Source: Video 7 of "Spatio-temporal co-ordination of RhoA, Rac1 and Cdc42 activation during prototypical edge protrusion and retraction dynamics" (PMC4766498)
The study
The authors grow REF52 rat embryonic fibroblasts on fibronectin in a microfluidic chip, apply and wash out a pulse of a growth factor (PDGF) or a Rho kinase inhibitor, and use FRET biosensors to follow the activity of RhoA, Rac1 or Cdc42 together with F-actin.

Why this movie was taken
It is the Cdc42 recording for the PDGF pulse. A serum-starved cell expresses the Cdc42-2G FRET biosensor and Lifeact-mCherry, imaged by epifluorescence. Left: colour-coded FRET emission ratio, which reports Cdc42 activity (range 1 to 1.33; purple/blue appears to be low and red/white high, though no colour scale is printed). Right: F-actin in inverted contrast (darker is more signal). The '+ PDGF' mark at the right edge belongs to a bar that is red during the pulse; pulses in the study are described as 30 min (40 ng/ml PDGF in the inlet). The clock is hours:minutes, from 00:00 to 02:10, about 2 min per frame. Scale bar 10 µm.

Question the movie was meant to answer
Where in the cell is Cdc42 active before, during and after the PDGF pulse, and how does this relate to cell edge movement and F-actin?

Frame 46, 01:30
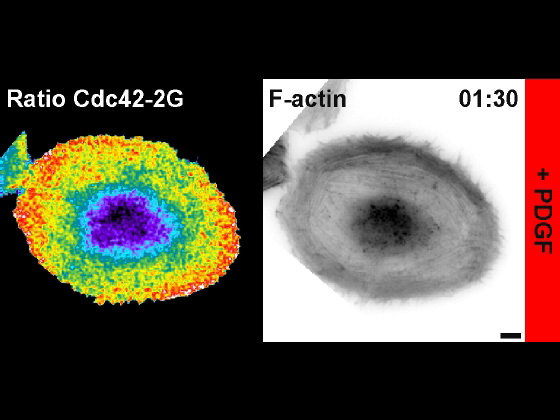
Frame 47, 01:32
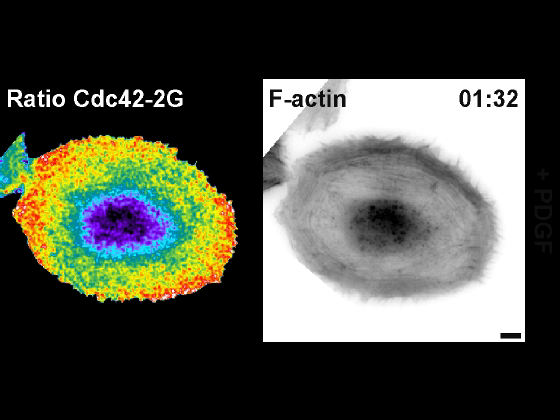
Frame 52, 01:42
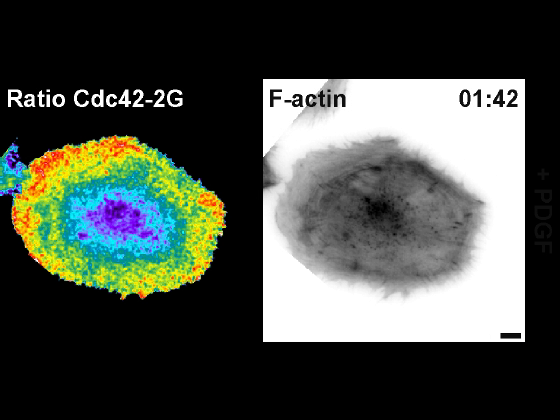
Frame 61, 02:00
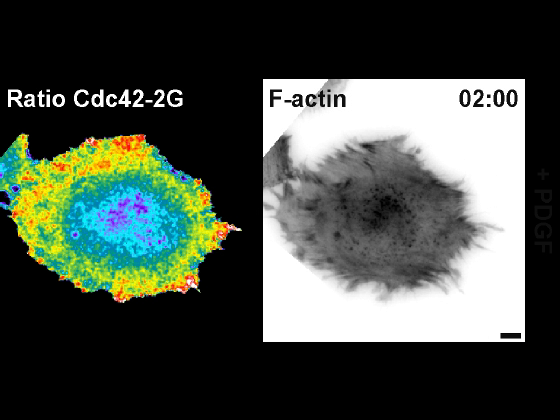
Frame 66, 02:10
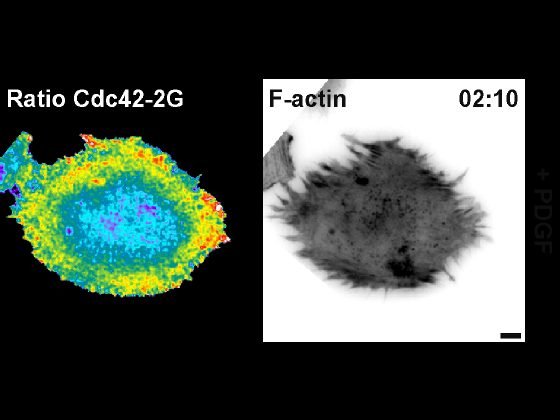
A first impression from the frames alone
The Cdc42 band comes off the margin and lies inside it after washout. During the pulse the highest activity sits at the very edge. After washout, by 01:54, the neighbour-facing lamella has a moderate margin with the strongest activity several micrometres behind it. The upper band also splits, leaving stripes inside and parallel to the edge; a short interior streak remains at 02:10 beside a moderate margin. Active Cdc42 is known to be membrane-associated, so a displaced band is not what simple fading at the edge would give. Inference: new lamella may advance past a stationary active zone, or active Cdc42 may be carried inward with flowing cortex or endocytic membrane.

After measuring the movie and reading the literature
Cdc42 signal briefly stronger inside one margin
After the growth factor is washed out, one side of this single cell shows, for about 15 minutes, slightly stronger Cdc42 sensor signal 4 to 10 micrometres inside the edge than at it, but a similar weak pattern was there before treatment and an optical cause is not excluded.

The tests that would settle the cause cannot be run here: there are no raw donor and acceptor channels, no inactive sensor in a contracting cell, and no second Cdc42 PDGF movie. What follows is what one cell shows.

Decoding the colours into position on the published scale, I compared the edge with a band 4.5–9 µm inside it. In the upper-left margin the edge is the stronger zone at 01:38 (inner minus edge -0.08±0.03), and the inner zone is stronger in 7 of 7 frames from 01:46 to 01:58 (+0.05 to +0.10). The edge weakens, the interior rises, and the margin hardly moves. The top margin does this in 4 of 7 frames, the neighbour-facing left margin in 1 of 7 and the lower-left in 0 of 7. That one left frame is the striking picture at 01:54, where the cell meets a low-ratio neighbour and the panel border. The streak at 02:10 is visible, but two measurements disagree on whether it stands out (+0.05; +0.02±0.04).

Neither proposed mechanism is supported. The upper-left edge is not advancing. The peak position jumps in and back without a continuous track, so inward flow is neither shown nor excluded. Washout is not required: the top margin was already reversed before PDGF (+0.09±0.03 at 00:38).

Around the free margin, reversal goes with a smaller cell radius (rho -0.76) and not with edge velocity. But the same radius gives opposite signs at different times, and reversal also goes with denser actin, less haze and lower sharpness. A contracted margin losing its rim signal and an optical effect are therefore almost equally likely (about 45% and 42%).

The same measurement finds no reversal in the other Cdc42 cell (Y-27632) or in the RhoA cell, and 50% of sectors reversed in the Rac1 cell after PDGF washout.

That Rac1 pattern is the paper's own result. For Cdc42 the paper reports persistence in retraction, and Fig. 4H, over 5 cells, plots front above back; Figs 5H and S4H agree. Its kymograph of this cell samples another side. What is left as new is an unreported exception in one margin of one cell. Cdc42 activity behind the edge, and its inward spread, were already described at 1–2 µm and on a faster scale (PMC4010534). The follow-up is the inactive sensor in contracting cells, with raw channels.

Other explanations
1. Optical or ratio effect: focus, thickness, folded or overlapping edge, weak rim signal (about 42%). For: reversal correlates with actin level (rho 0.74; 0.91 before PDGF, 0.43 after), with less haze (-0.67; -0.77, -0.30) and with lower image sharpness (-0.59; -0.90, -0.34), so contraction and focus or thickness are confounded. A dark actin blob carries a ratio dip of 0.07–0.17 at f53–56, fading to 0.02–0.05 at f57–58. The f58 left dip is one frame beside the neighbour. Against: pixelwise ratio–actin correlation is weak and changes sign (-0.49 to +0.33); the T17N profile is reported flat (Fig. 3G), but in one displayed cell that was not challenged; the RhoA cell never reverses with the same analysis.
2. New lamella advancing past a stationary active zone (about 5%). Against: the upper-left edge is static or slowly retracting (103 to 100 px) as the inner zone becomes dominant. For, weakly: the left edge advances about 3–4 µm by f57, but it reverses in one frame only.
3. Active Cdc42 carried inward by cortical flow or endocytic membrane (about 5%). For: the upper-left peak lies about 6 µm further in at f54–57 than at f50, and still deeper (r about 70) at f58 and f61–63. Against: the values jump back to 86–88 at f59–60, so there is no continuous track. At 2 min per frame in widefield, transport cannot be told from switching. No flow was tracked.
Remaining about 3%: none of these.

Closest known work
PMC4766498 (source, opened): the nearest. Same geometry reported for Rac1 in retraction; its Cdc42 averages go the other way.
PMC4010534 (opened, passages): Cdc42 sensor in MEFs; coupling of Cdc42 to edge motion peaks 0.9–1.8 µm behind the edge with lags growing inward, read as diffusive transport of active Cdc42; Cdc42 stays raised on macropinosomes moving inward. Same: Cdc42 activity behind the edge and inward transport already proposed. Differs: coupling during random protrusion on a 10 s sampling, not a ratio maximum 4–10 µm inside for minutes.
PMC10724141 (opened, passages): Rac coupled to protrusion, Rho to retraction; this pattern not in the passages read.
PMC10881163 (search opening only, not opened): Cdc42 at the keratinocyte trailing edge.
Left as new: one margin of one cell in which Cdc42 sensor signal is briefly lower at the rim than inside.

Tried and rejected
Fixed rim bias from dark or compressed edge pixels: rejected as the whole cause, since only 8% of sectors reverse late in the pulse and none in the RhoA cell. Splice or duplicate frames: F-actin differences are smooth over f49–62. Edge velocity: no relation in this movie (rho -0.10; -0.05 by sector, with 19% reversed when retracting and 28% when static), although it is weakly related in the Rac1 cell (rho -0.32). Pixelwise F-actin: weak and inconsistent. A first left sector (165–195°) gave a sustained band but included the neighbour bridge; 180–195° left one frame. The whole-cell figure of 34% reversed sectors after washout (8% late in the pulse, 23% before) includes the neighbour-contaminated sectors and is not used as a headline.

